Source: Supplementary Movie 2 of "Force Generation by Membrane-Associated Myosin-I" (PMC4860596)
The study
The authors use optical tweezers and simulations to study the motor protein myosin-IC (Myo1c) while it is bound to a lipid bilayer and interacts with an actin filament. The bilayer coats silica beads that serve as pedestals. This is a cell-free system.

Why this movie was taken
It is a control on the lipid coating of the pedestals. The round objects are silica beads, 5 µm in diameter, coated with a supported bilayer containing 0.1% lissamine rhodamine-labelled lipid (LRPE); the methods give the rest as 2% PtdIns(4,5)P2 and 97.9% DOPC. Grey level reports the labelled lipid. A small area on the top of the beads is photobleached; the text does not say which bead or beads in view are targeted. Spinning-disk confocal, 561 nm laser, 100× objective, single panel. The methods describe about 5 s of recording before a bleach of about 4 s, then 60 s after, at 18.5 frames/s; the printed clock runs from 0.000 to 31.914 s, so the file may be shortened or sampled differently. No scale bar is visible in the supplied frames.

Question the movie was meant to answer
How does the fluorescence of the lipid coating behave over time around a local photobleach, and what does this indicate about lipid mobility?

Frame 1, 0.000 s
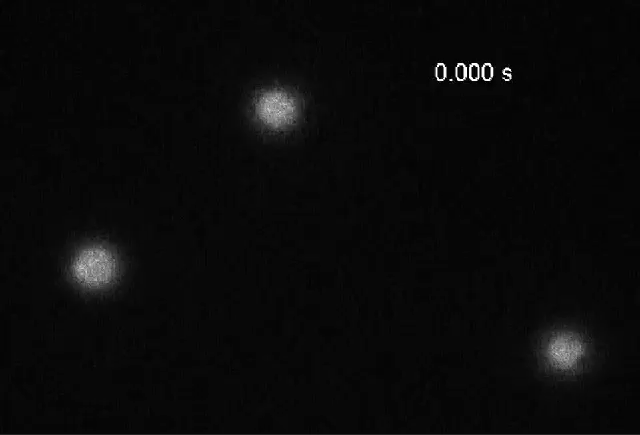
Each silica bead carries a supported bilayer: mostly DOPC, with 2% PtdIns(4,5)P2 as the anionic lipid that Myo1c's tail binds and a trace of LRPE as the reporter. In a fluid bilayer, a thin water film keeps the lipids from sticking to the silica, so they exchange neighbours and wander in the plane of the membrane. That fluidity matters for the motor. A myosin anchored to mobile lipid can drag its anchor through the membrane while pulling on actin, whereas one anchored to stuck lipid would behave as if fixed to glass. Bleaching destroys dye in one patch without removing the lipid, so any later return of signal there should come from unbleached LRPE diffusing in from the rest of the bead.

The coating now looks intact and unperturbed. LRPE fills a disc on all three beads, with fine grain that is probably camera noise and no dark patch, so this is most likely the pre-bleach state. A filled disc rather than a ring fits a focal plane near the bead's top. The space between beads is dark, so little labelled lipid is detectable off the beads in this plane. Even coverage does not show fluidity, because immobile lipid or a dense layer of adsorbed vesicles could look the same.

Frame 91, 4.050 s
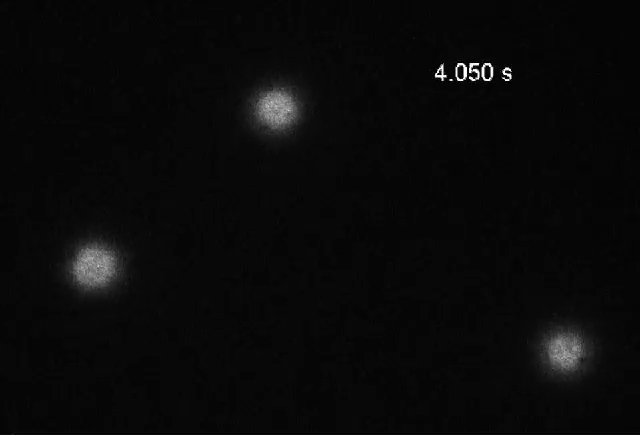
The lipid coating holds nearly steady over these four seconds, and no bleach has reached any bead yet. All three beads stay in place and keep filled LRPE discs, losing only about 2–4% of their signal, so this still reads as the pre-bleach baseline. The imaging light probably destroys a little dye, and the bilayer does not visibly peel or shed lipid. A later abrupt local loss would therefore be hard to blame on drift or on this slow fading.

A steady signal does not mean still lipids. In a uniformly labelled fluid membrane, LRPE molecules leaving any spot are replaced by others arriving, so diffusion is invisible until a bleach breaks that balance.

The most isolated bead carries a small dark nick at its rim that keeps its place and depth through the interval. It is too small and too peripheral to look like the bleach, and it was there from the start, so a coating defect or attached debris is likely.

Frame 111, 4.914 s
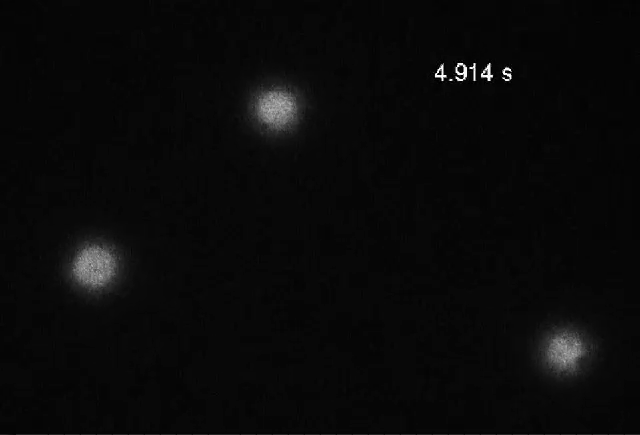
The lipid coating is still in its unperturbed state. LRPE covers all three beads at the same brightness as before to within about 1%, with no bleached patch on any of them, so there is nothing yet from which to read mobility. By the methods' timing the bleach should be close, making this probably the last stretch of baseline.

The most isolated bead still has its small dark nick at the rim. It looks sharper in some frames than others, as image noise would make it, but on average it has neither moved nor deepened. That is what a gap in the bilayer or firmly attached debris on a bead that does not turn would do. Loose debris or bead rotation is not needed to explain it. The nick does not grow, so it is not the start of the bleach.

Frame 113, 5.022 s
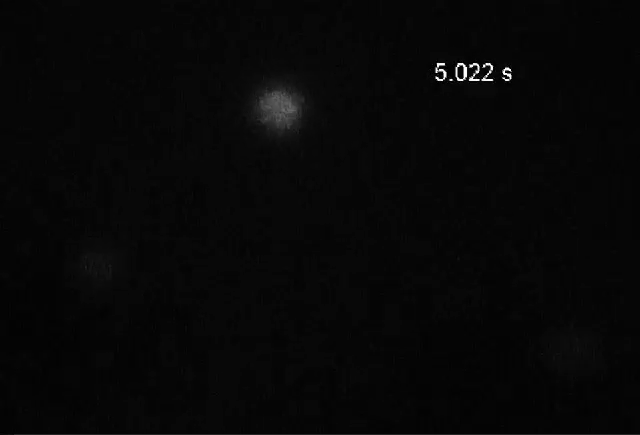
The bleach has struck: LRPE has been destroyed, or at least switched dark, on all three bilayers between one moment and the next. Signal falls to about 5–6% of its previous level on two beads, while the third keeps about 55% across its whole disc. Diffusion cannot do this. Fluid supported bilayers typically have lipid diffusion coefficients of about 1 to several µm²/s (2.7 µm²/s in one DOPC and PtdIns(4,5)P2 bilayer, PMC10646037), so a lipid moves only around a micrometre in 0.1 s, and these membranes show no visible connection for exchange. Peeling of three coatings in step is also implausible.

The clock runs on without a break, so the roughly 4 s bleach in the methods probably sits in a gap it does not count. A uniform dimming of the imaging light would have lowered all three beads by the same fraction, and it did not. The third bead probably received a weaker or smaller dose.

The two dark discs are dark right across, so any unbleached reservoir would have to lie on the flanks below this plane. The beads also step sideways together by a small fraction of their width, but the third disc keeps its diameter, so defocus is an unlikely cause. Lipid mobility cannot be judged yet.

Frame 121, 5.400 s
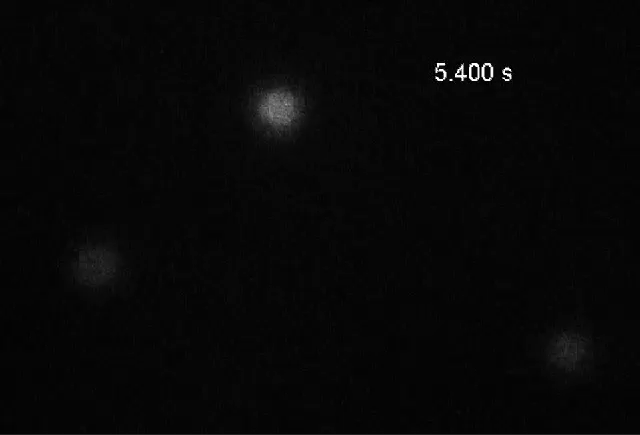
Unbleached LRPE is probably already flowing back over the tops of all three beads, the first hint that this coating is fluid. In about 0.4 s the two darkest discs climb steadily from about 5–6% to 17–20% of baseline, and the third from about 55% to 67%. The gains are similar in size, so relative to what it lost the third bead regains about 28% against roughly 13–16% for the others. Returning excitation should multiply all three by one factor, and here the dark discs roughly triple while the third gains about a quarter. Refilling from each bead's own reserve fits better. The third bead's faster refilling suggests a smaller bleached area or a larger unbleached reserve.

With typical supported-bilayer diffusion, lipids cover a micrometre or so in this time, enough to begin refilling a small cap from the bead's flanks, which would lie below the focal plane. No inward-moving edge is resolved: centre and rim of the discs brighten together. Dye leaving a reversible dark state could therefore contribute. Continued slowing recovery would fit diffusion.

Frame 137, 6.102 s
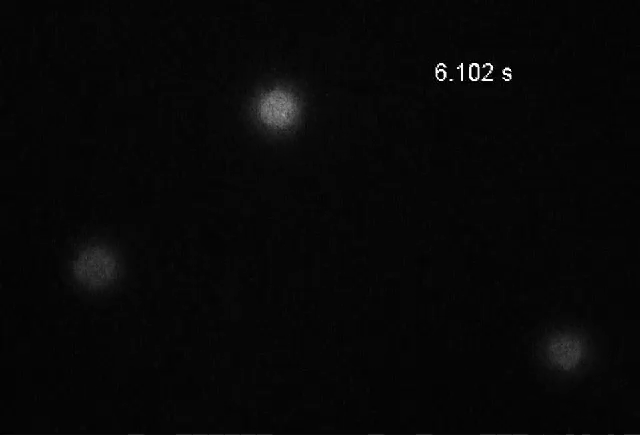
Unbleached LRPE is probably still spreading into the depleted caps, at a lower rate. Over these 0.7 s the two darkest bilayers nearly double, from about 17–19% to 31–36% of baseline, and the third rises from about 67% to 77%. The gain per second is roughly half what it was just after the bleach, or a little more on the two dark beads. A steep first rise followed by a gentler climb is what diffusion predicts: the gradient between bleached cap and unbleached flank is sharpest at first, then flattens as lipids mix.

On a 5 µm bead, the slowest lipid exchange between top and bottom should take about R²/2D, or roughly 1 to 3 s for a typical D of 1 to 3 µm²/s, so unfinished recovery at this point is reasonable. Immobile lipid would not refill a bleached cap. The discs fill without a visible advancing edge, so the route from the flanks is inferred, and slow reactivation of dark dye remains possible. The dark space between beads gives no sign of lipid passing from one to another.

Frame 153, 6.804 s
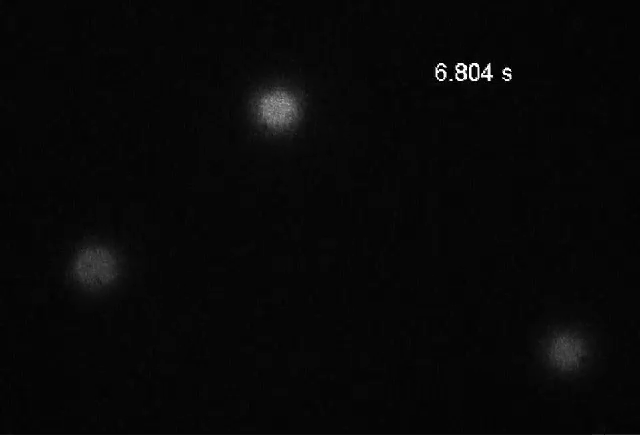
LRPE keeps flowing into the depleted caps, and the rate goes on falling. Over these 0.7 s the two dimmer discs gain a clear further step, from about 31–36% to 40–45% of baseline, while the third rises only from about 77% to 81%. The gain per second on the dimmer beads is now about half to two thirds of what it was in the preceding interval. That fits a shrinking gradient between cap and flank, and nothing here is a plateau yet.

All three coatings remain below their pre-bleach brightness, which need not mean that lipid is stuck. Each bead is a closed membrane with a finite dye supply. If the bleach lasted about 4 s, as the methods state, and lipids exchange around the bead within seconds, fresh LRPE would have kept entering the beam and being destroyed. A fully fluid bilayer could then level off low, with its whole dye pool depleted. The lasting brightness difference between beads fits separate pools, with no detectable exchange between them.

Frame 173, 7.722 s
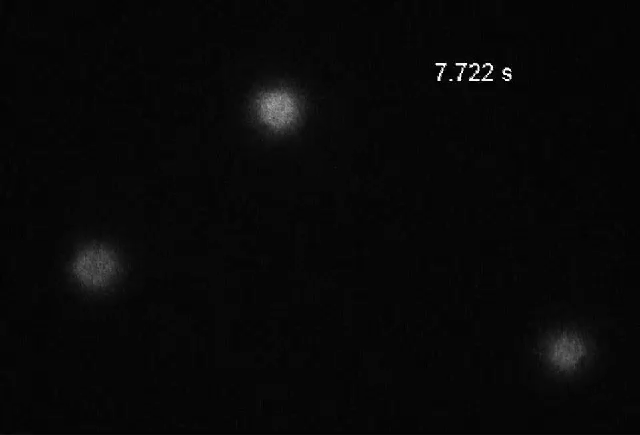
The bilayers on the two dimmer beads are still refilling. Their LRPE rises from about 40–45% to 48–53% of baseline over these 0.9 s, at a little under 0.1 of baseline per second, while the third gains about 3%. As cap and flank approach the same dye density, more LRPE molecules leave the cap for each that enters, so net gain fades even though individual lipids probably keep moving as fast as before. The steady rise also means that imaging light is not destroying dye faster than it is supplied. Slow dye reactivation could still contribute.

The isolated bead's rim nick stays where it was and as dark relative to its disc as before the bleach, although the disc around it has been refilling. Dye-poor fluid lipid would not behave like this, because diffusion would erase so small a gap in well under a second. A bilayer defect or attached debris fits better.

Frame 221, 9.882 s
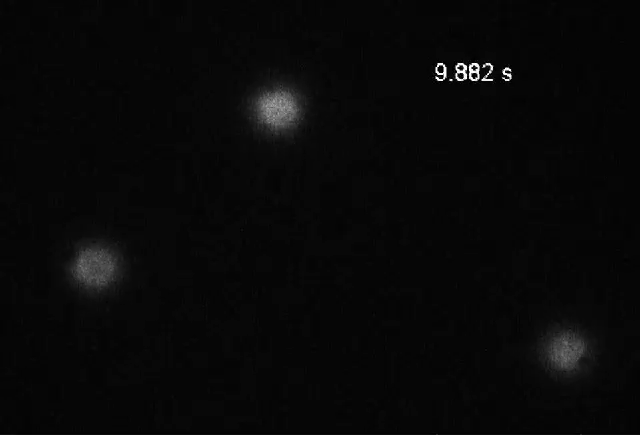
The third bead's bilayer has probably come close to an even spread of its surviving LRPE: it reaches about 86–87% of baseline by about 8.3 s and then holds. The two dimmer beads have not. Over these 2.2 s their discs rise from about 48–53% to 56–60%, roughly a third as fast as in the preceding second but well beyond flicker. Recovery is now outlasting the 1 to 3 s of mixing expected for a bead this size with a D of 1 to 3 µm²/s. Either the lipid on these beads moves more slowly than that, or a slower pool follows the fast one.

The beads began with different losses and are refilling on different schedules, and they stay at different levels, so exchange between them remains undetectable. The level alone cannot separate a depleted dye pool from some stuck lipid. Stuck lipid should leave the cap dimmer than the flanks, but the flanks lie outside this plane.

The isolated bead's nick stays at the same place on its rim, as expected for a fixed defect or firmly attached debris.

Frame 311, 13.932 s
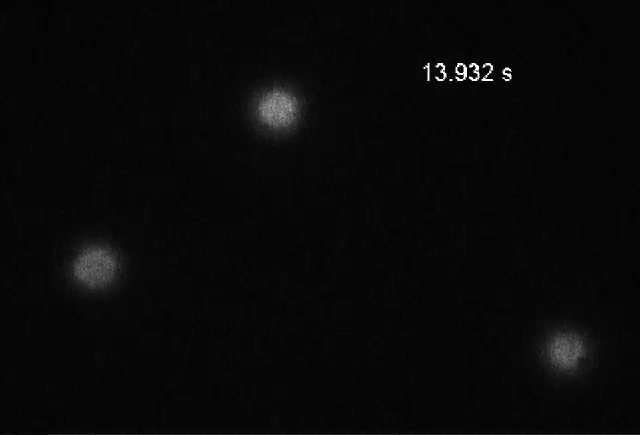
LRPE is still entering the caps of the two dimmer beads slowly: over these 4 s they rise from about 56–60% to 61–65% of baseline, a little over 1% of baseline per second. The third bead holds level at about 87%, and because it is imaged in the same light, a brightening lamp would not explain the rise on the other two.

Nine seconds after the drop, this slow phase says something about speed. It has outlasted the 1 to 3 s expected for a D of 1 to 3 µm²/s. One lipid population with a D of a few tenths of a µm²/s would need about 10 s for its slowest exchange around the bead, while filling a small bleached cap faster at first. A fast pool followed by a slow one would look similar. The remaining shortfall could be destroyed dye, lipid still arriving, stuck lipid, or a mixture.

LRPE also reports only its own movement. PtdIns(4,5)P2, which anchors Myo1c, shares the bilayer but could be slowed by its charged headgroup or by bound motor, so LRPE return suggests, without proving, a mobile anchor.

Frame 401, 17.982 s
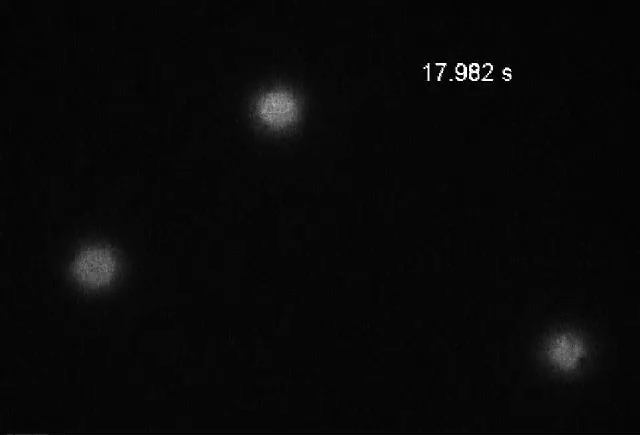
The slow tail continues. Over these 4 s the two dimmer caps gain about another 3–4% of baseline, reaching about 65–69%, while the third stays near 87–89% within its flicker. The isolated bead is slowing more than the other dim bead. A slow LRPE supply is therefore still reaching these caps 13 s after the bleach, and imaging light is not removing dye fast enough to hide it. The nick on the isolated bead stays at the same place, again favouring something fixed there.

Even if the tail means that LRPE moves at only about 0.3 µm²/s, the membrane would be a slippery anchor. By the Einstein relation, drag on one such lipid is about kT/D, so pulling it at 1 µm/s would meet only about 0.014 pN, far below the piconewton forces myosins typically produce. Full-length Myo1c drives actin over a 2% PtdIns(4,5)P2 bilayer at only about 5–23 nm/s at 37 °C (PMC7948490), where the drag per lipid would be smaller still. A Myo1c anchored this way would probably slide its lipid easily, though its tail and bound PtdIns(4,5)P2 may feel more drag than LRPE does.

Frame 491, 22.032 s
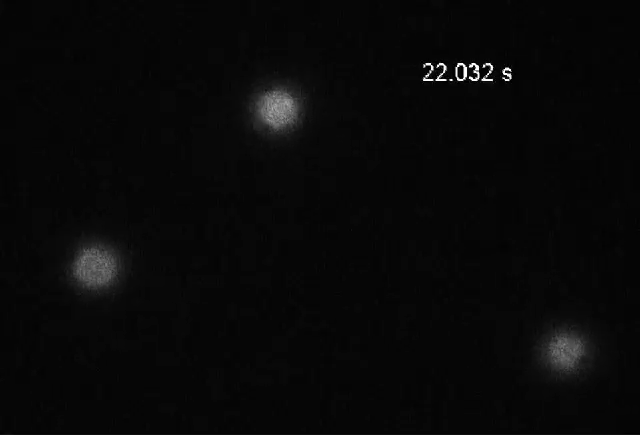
Recovery is ending bead by bead. The isolated bead's coating is level over these 4 s at about 69% of baseline, while the other dim bead still gains 2–3% and draws nearly level with it in proportion, at about 68%. The third bead holds near 88%. LRPE has thus kept arriving for some 15 s after the bleach on at least one bead. The rim nick on the isolated bead is as dark relative to its disc as before and in the same place, as expected for a fixed feature.

One candidate for both the slow arrival and the missing signal is the bilayer's two-sidedness. LRPE probably sits in both leaflets, and in some supported bilayers the leaflet facing the solid moves much more slowly: 0.23 against 1.95 µm²/s for the outer leaflet in one study on a graphene support (PMC12087848). Outer-leaflet lipid would then refill the cap first and the inner leaflet would follow. Myo1c would bind PtdIns(4,5)P2 in the outer leaflet, so a slow inner leaflet would not make its anchor immobile. This movie cannot separate the leaflets. A single, moderately slow lipid population and depletion of the whole dye pool could account for much of the same behaviour.

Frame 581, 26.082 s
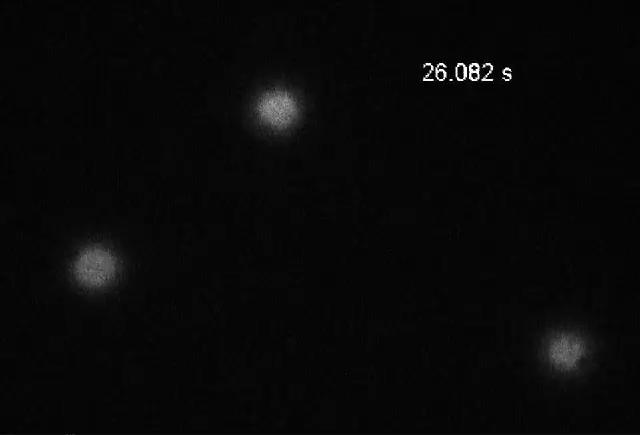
The coatings did not visibly change over these 4 s, and this is the first interval in which all three hold without a clear recovery trend. LRPE stays at about 68% and 70% of baseline on the two dimmer beads, and the third drifts down by about 2%. The surviving mobile dye has therefore probably finished, or nearly finished, spreading around each bead, although slow loss to the imaging light could offset a small remaining gain. The isolated bead's nick stays at the same place on the rim, so the bead has probably not turned noticeably, and surrounding lipid has not filled the nick in.

The plateau does not settle why recovery is incomplete. Bleaching the same caps again would help. If the shortfall is stuck, already bleached lipid, a brief second bleach should be followed by nearly full return to this new level. If the whole dye pool was depleted by a long bleach, a repeat of that bleach should lower the level by a similar fraction again. This movie shows no such second bleach so far, so both remain open.

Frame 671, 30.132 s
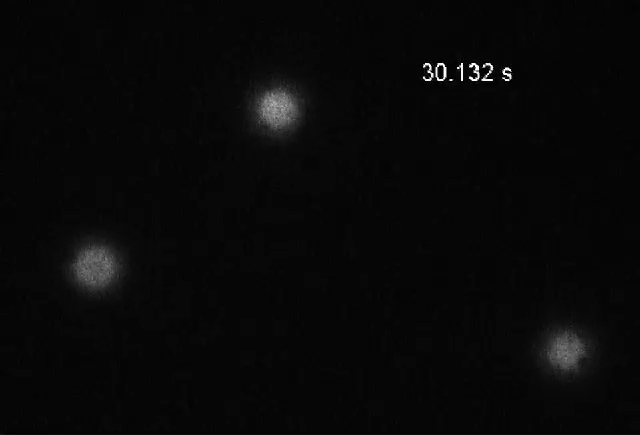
The coatings show no further recovery that can be told from fluctuation over these 4 s. All three discs drift up together by 1–2% of baseline, including the third, which stopped recovering long before, so a small shared change in light is likelier than new lipid. About 25 s have passed since the drop, and the tail on the two dimmer beads faded roughly 13 to 17 s after it. Any missing lipid is therefore either much slower than that tail or simply carries destroyed dye. The isolated bead's nick remains at the same place.

For Myo1c, the early return matters more than this plateau. The two dimmer caps regained half of their eventual return in about 1.3 to 1.6 s. Full-length myosin-IC isoforms release ADP from actin at about 0.4–0.7 per second at 20 °C (PMC7948490), which implies unloaded attachments of roughly 1.4–2.5 s. If the return was diffusion, an anchoring lipid could move appreciably during one attachment. No bead stayed undimmed to serve as a reference, but the beads' different losses and recovery rates are hard to explain by a change in illumination alone.

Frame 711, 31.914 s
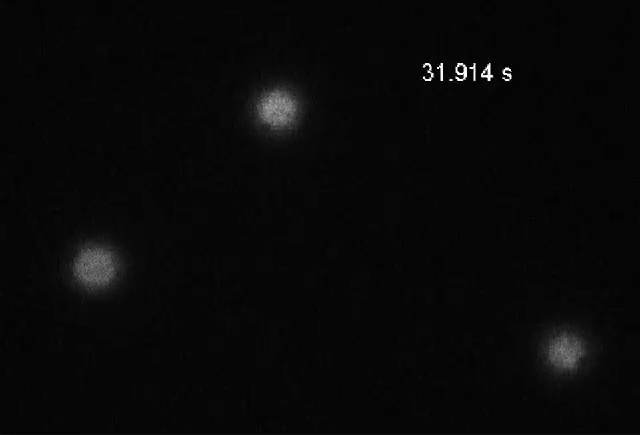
The coatings did not visibly change in these last 1.8 s. LRPE ends at about 70% of baseline on the two dimmer beads and about 86–87% on the third, and the isolated bead's nick keeps its place and depth. The movie therefore ends in a plateau, about 27 s after the drop, with no second bleach to reveal why recovery is incomplete.

Taken together, the sharp drop, a return whose first half took 0.6 to 1.6 s depending on the bead, a tail of some 15 s on the two dimmer beads and the level ending are best explained by a fluid bilayer in which much of the LRPE mixes around each bead within seconds to about ten seconds. That supports treating Myo1c's lipid anchor as mobile, so that resistance to actin gliding would come largely from membrane drag and motor attachment rather than from a rigid tether. It remains an inference: the edge of the bleached area was never resolved, no bead served as an unbleached reference, and LRPE stands in for PtdIns(4,5)P2.

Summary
Each bead carries a closed, supported bilayer in which PtdIns(4,5)P2 would anchor Myo1c and trace LRPE reports lipid. From 0 to 4.914 s, LRPE covered the visible caps nearly steadily, fading by about 2–5%. By 5.022 s all three coatings had lost signal, two to about 5–6% of their level and the third to about 55%. The drop was too fast and too widespread for lipid movement, and too uneven for a simple loss of illumination, so photobleaching in a gap not counted by the clock is the likeliest cause.

All three caps began recovering at once, probably as unbleached LRPE diffused up from the flanks. The two darkest reached about 17–20% of baseline at 5.400 s, 31–36% at 6.102 s, 48–53% at 7.722 s, 56–60% at 9.882 s and 61–65% at 13.932 s, then levelled near 70% by about 18 to 22 s. The third levelled at about 87% by about 8.3 s.

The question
Partly answered. Coating fluorescence is nearly steady, falls abruptly, then returns quickly at first and more slowly later. Half of the return took about 1.3 and 1.6 s on the two darkest beads and 0.6 s on the third. Immobile lipid would not refill a bleached cap, so much of the LRPE is probably mobile, mixing around each bead within seconds to about ten seconds. The final shortfall, about 30% on two beads and 13% on the third, could be destroyed dye or stuck lipid.

The bleach boundary was never resolved, since centre and rim of each disc brightened together, and no bead stayed undimmed. All three discs stepped the same way at the bleach, by several percent of their width, and a slight offset of about 3% remained. Their widths were unchanged once the signal returned and recovery persists when they are aligned, so this disturbance does not account for the return. PtdIns(4,5)P2 mobility was not measured.

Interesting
1. Recovery on the two darkest beads has a fast and a slow phase, with time constants of about 1.1–1.4 s and 6–12 s. The slow phase could be lipid in the silica-facing leaflet, which moves about eight times more slowly than the outer one in another supported bilayer (PMC12087848), or simply the last exchange around the bead by one population with D of a few tenths of a µm²/s, or dye reactivation. I am confident of the tail and unsure of its cause. Quenching outer-leaflet dye before bleaching, or repeating with a photostable dye, would help separate these.

2. The third coating lost least and gained least, yet it regained its share about twice as fast. A weaker dose over the same area should change the depth of the loss rather than the time course, so a smaller bleached area or more mobile lipid is likelier to be involved. Bleaching each bead alone with the same dose, while imaging its flank and an untouched bead, would test this.

3. A small rim nick stays fixed on the most isolated bead throughout, and it does not fill in while the surrounding coating recovers. It is probably a bilayer gap or attached debris, because dye-poor fluid lipid should mix away quickly. Some coated beads in the paper's companion z-stack also have dark gaps, which favours a defect. A z-stack of this bead with a second membrane dye and transmitted light could distinguish them; a gap would matter if Myo1c or actin touched bare silica.

